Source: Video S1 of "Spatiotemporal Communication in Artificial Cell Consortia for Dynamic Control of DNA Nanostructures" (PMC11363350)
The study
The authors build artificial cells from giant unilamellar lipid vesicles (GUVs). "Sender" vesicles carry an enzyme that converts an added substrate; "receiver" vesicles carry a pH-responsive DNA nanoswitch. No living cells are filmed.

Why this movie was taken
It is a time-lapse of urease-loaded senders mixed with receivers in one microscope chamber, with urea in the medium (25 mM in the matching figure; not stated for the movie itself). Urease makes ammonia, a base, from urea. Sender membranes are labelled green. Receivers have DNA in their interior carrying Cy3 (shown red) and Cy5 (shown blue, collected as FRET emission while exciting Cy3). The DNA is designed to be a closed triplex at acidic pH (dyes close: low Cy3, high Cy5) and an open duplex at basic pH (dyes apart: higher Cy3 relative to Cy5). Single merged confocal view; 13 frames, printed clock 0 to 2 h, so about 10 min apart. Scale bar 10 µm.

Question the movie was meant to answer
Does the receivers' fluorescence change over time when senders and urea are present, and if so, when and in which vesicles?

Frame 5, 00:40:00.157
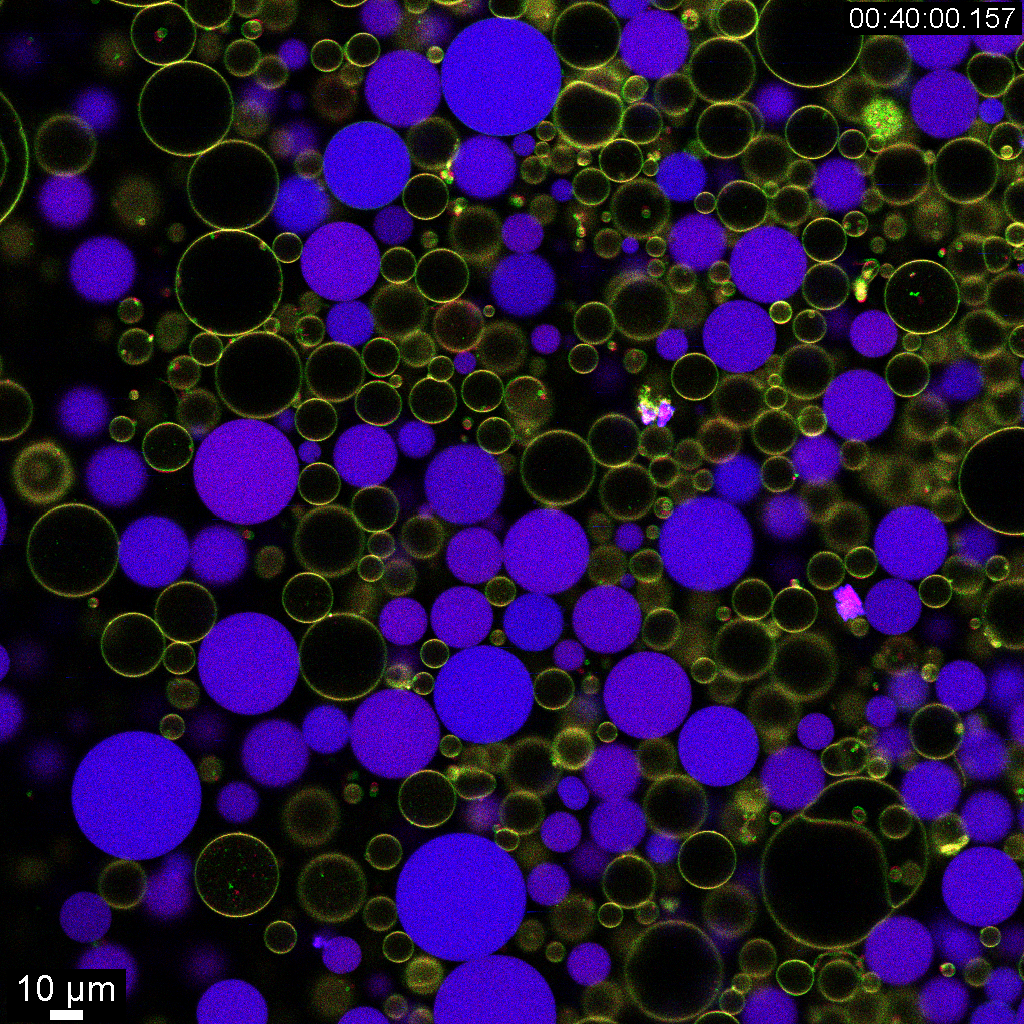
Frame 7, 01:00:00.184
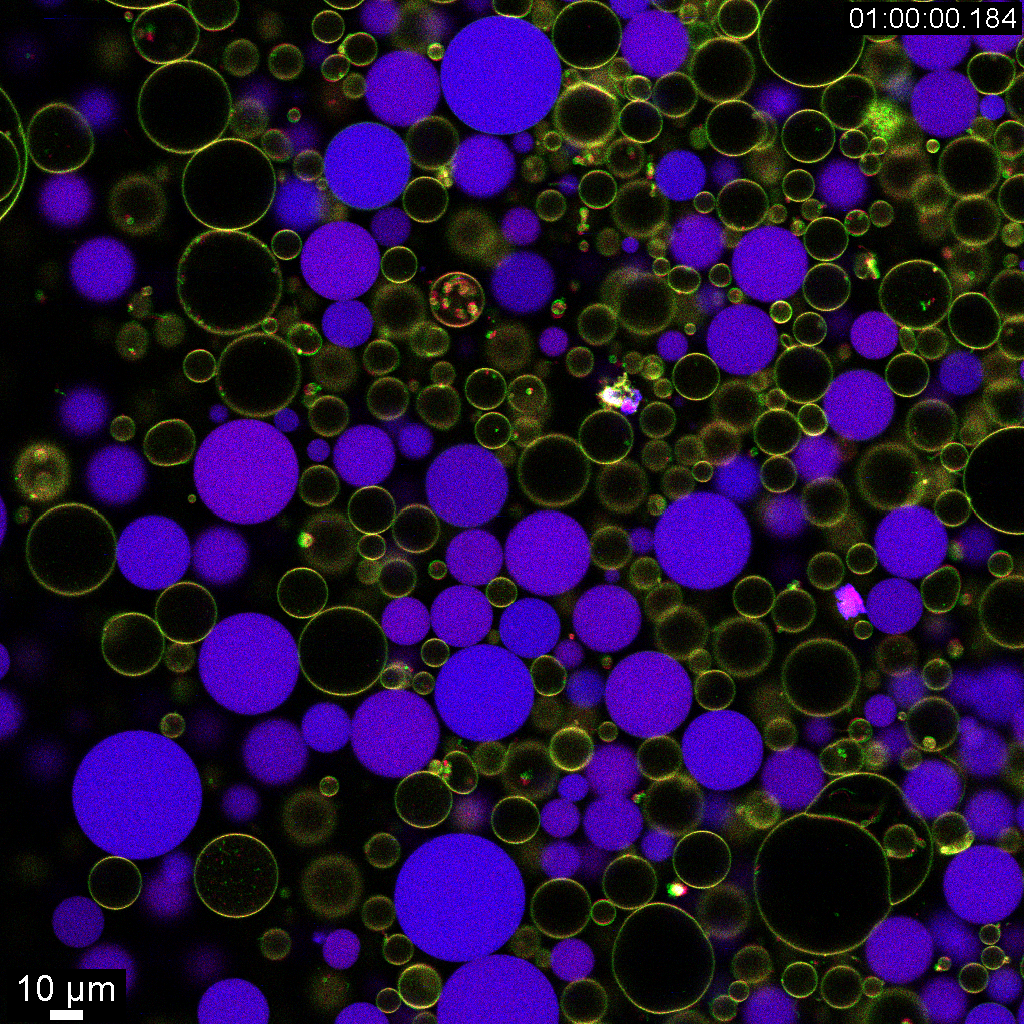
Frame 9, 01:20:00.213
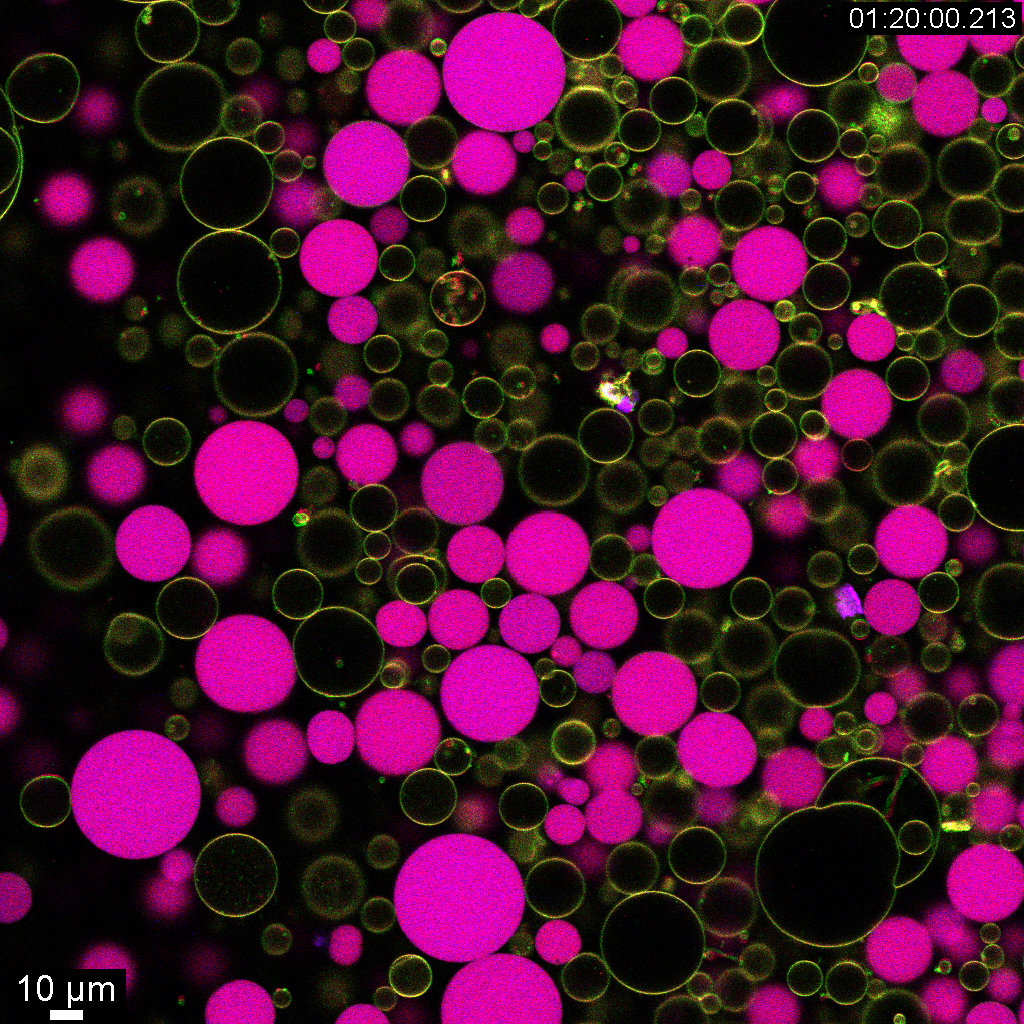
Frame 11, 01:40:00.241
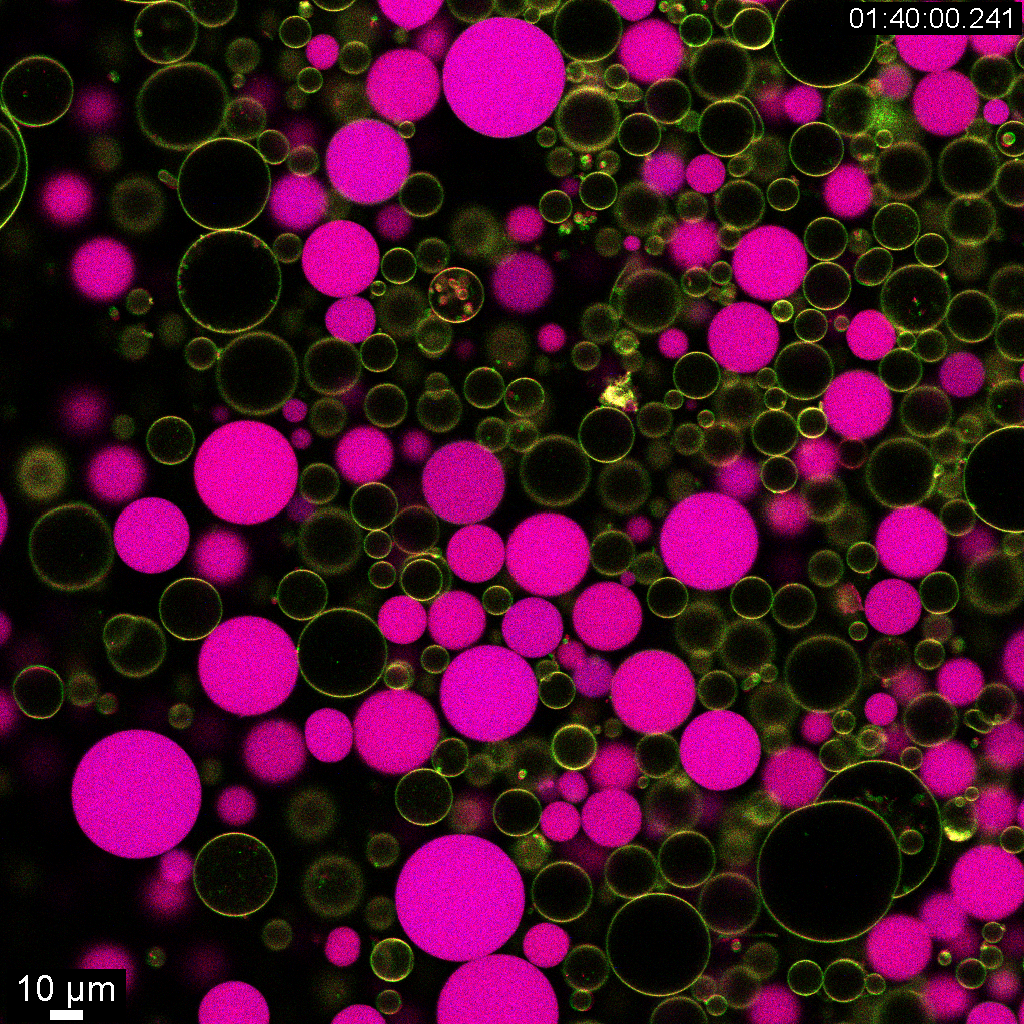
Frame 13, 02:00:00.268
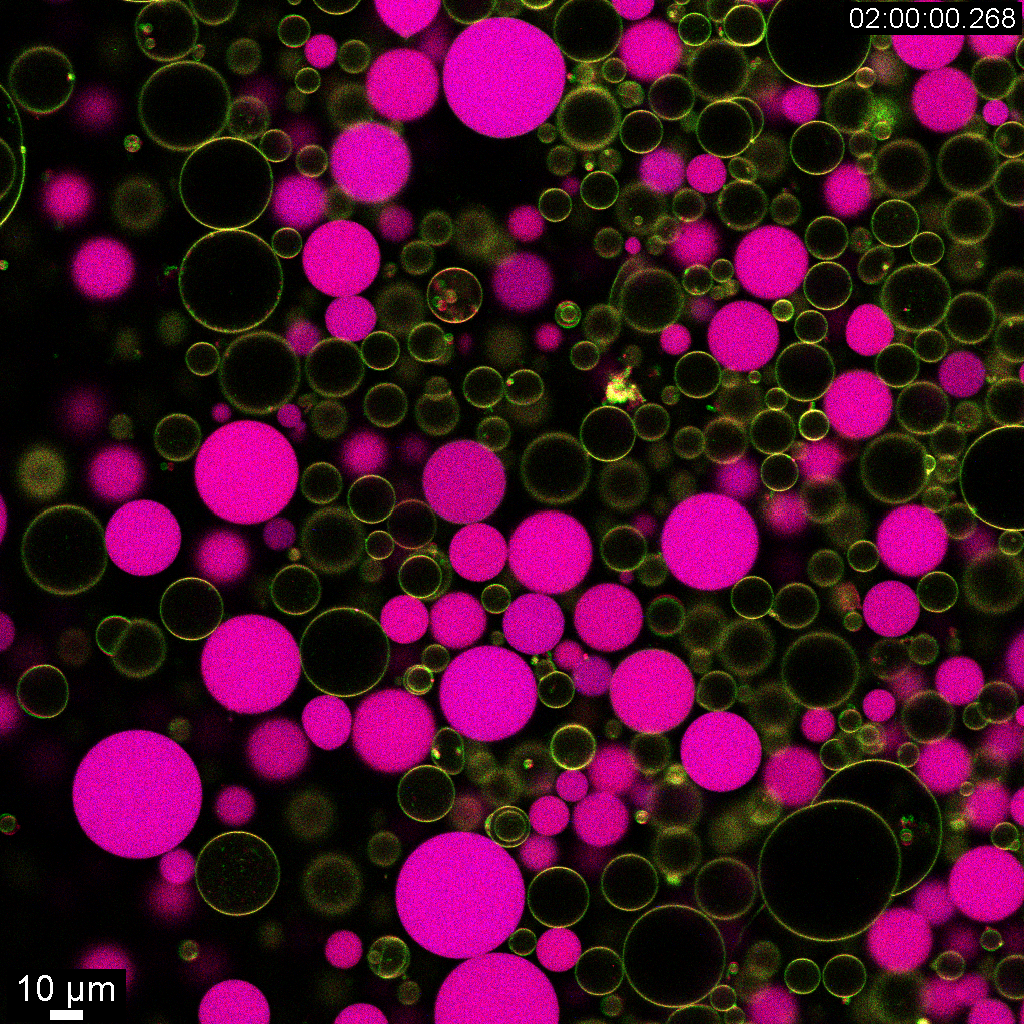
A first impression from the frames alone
A previously round sender gains an internal partition as receivers switch and looks like two overlapping vesicles by 2:00. The frames show this sender as one round ring through about 0:50. At 1:10 faint shading crosses its lumen, at 1:20 to 1:40 a second curved outline and lipid-bright patch appear on one side, and at 2:00 a smaller, distinct ring overlaps a larger, dimmer one. The notes do not describe it. It coincides with the receiver switch. Inference: base made inside the sender, with its osmolytes, could change the balance between membrane area and volume and drive budding or early division. Urease-driven self-division has been reported for vesicles of other lipid composition. A small vesicle sliding over or under the sender is a strong alternative in a single plane.

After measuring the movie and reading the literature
A second vesicle probably tilts into view
One enzyme-loaded vesicle seems to grow an internal wall as its neighbours change colour, but the blur that becomes the wall starts 30 to 40 minutes earlier, and the pattern fits best, though not conclusively, a second attached vesicle tilting into the single imaged plane.

The two deciding tests, a z-stack and a time-lapse of the same senders without urea, do not exist in this material. What follows concerns one vesicle, and its cause is inferred.

Senders carry urease, which makes ammonia from urea. The first reader saw a round sender gain an internal partition as receivers changed colour, and suggested budding or division.

The change is real. In frame 3 the sender is a single ring; by 2:00 it is a sharp small ring joined to a larger, blurred one across a slanted septum. The timing needs correcting. A one-sided haze begins at 0:30-0:40 and rises from 13 to 40 units by 1:00 while the opposite side stays at 11-12. Receiver Cy3 is almost flat until 1:00. Only the most visible step coincides with the switch. Urease presumably acts before receivers report it, so early onset weakens but does not exclude an enzyme effect.

Several features suggest movement through a thin optical section: haze becomes a disc, then a ring; the septum changes orientation; the large ring blurs while a touching neighbour stays sharp. Four similar sites picked by eye include two partitioned at 0:00, one forming from 0:20-0:40, and one appearing at 1:10. Partners therefore occur without the switch, but this is no rate. Both other movies contain touching or nested vesicles from the first frame.

Some measurements go against this reading. Calibrated on nine other senders, blur predicts 92% of the original radius at 2:00; the target is at 83%, 4.8 residual standard deviations lower. The calibration has few strongly blurred points, but defocus alone does not account for the size. Plausible radii conserve membrane area with some volume loss. Among the nine, seven ended larger and two smaller, so there is no common shrinkage, yet one (B) fell 4.5% at steady focus. Figure S14 shows septated clusters in one urea panel and fewer obvious ones without urea, uncounted. No arriving partner was traced.

I put a second vesicle tilting into plane at about 70%, an internal compartment at 8%, urease-driven budding at 10%, and other shape change or fusion at 12%.

The paper uses the movie for receiver fluorescence only; Figures 1, S10, S11, S12 and S14 do not track sender shape. The nearest work opened, PMC8306738, reports urease-driven budding in POPC/oleic acid membranes. These senders have no added fatty acid and show no prolate or pear stage at 10-min sampling. The likely reading is ordinary; the interpretation remains undecided.

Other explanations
1. Urease-driven budding or division (about 10%). For: largest step at the switch; excess shrinkage after blur correction; R_large 28-29 px with R_small about 19 px gives 0.99-1.07 of the original area including one septum and 0.81-0.91 of the volume, which does not exclude division; S14 clusters with urea. Against: haze onset precedes the receiver switch, though urease may act before receivers report it; no prolate, pear or neck stage seen at 10-min sampling; no added fatty acid; no shared shrinkage in the other 9 senders: first to last R, 7 rose (1.0 to 22.7%, some of it from gaining focus) and 2 fell, B by 4.5% at nearly unchanged focus, mostly before the switch, and D by 6.1% with blur.
2. Osmotic or other budding/shape change not caused by urease (about 7%). Not separable from rival 1 here; B shows real radius change is possible.
3. Internal vesicle or lamella moving into plane (about 8%). For: haze stays within the footprint in frames 4-8; nested vesicles occur. Against: the small ring clearly protrudes by frame 13.
4. Other, including fusion or partial wrapping of an arriving vesicle (about 5%): untested.
Display, bleed-through or splice artefact: rejected; the septum is in red and green and evolves over several frames.

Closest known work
Nearest, PMC8306738 (opened): urea-urease drives GUV budding in POPC/oleic acid membranes within a narrow composition range; high POPC makes vesicles less prone to bud. Same enzyme, different membrane. What would be new is only budding without added fatty acid, which is not shown here.
PMC9224789 (opened): review of urease self-division from sphere to prolate to pear to two daughters; those intermediates are not seen here.
PMC9007528 (opened): urease pH clock in POPC microvesicles; the passages returned mention no shape change.
PMC12636076 (opened): large GUVs partially wrap small ones through induced depletion adhesion; similar two-compartment midplane pictures.
PMC8157745, the original self-division paper, was unavailable.

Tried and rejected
First circle fits included neighbour contacts (residuals about 2.5 px); replaced by clean-arc and robust fits. My earlier claim that defocus alone explains the shrinkage failed its test and is withdrawn. Area/volume budget is not decisive because the large ring's true radius is unknown out of focus. The blurred upper-left vesicle of frames 3-6 was rejected as the partner because it persists; a tiny vesicle in frames 4-6 is too small. Three other sites viewed in a check were not used as evidence: (645,290) has a faint second outline from before the switch, (510,825) is a nested vesicle arriving late, (575,745) stays one ring. No automated partition count was made.

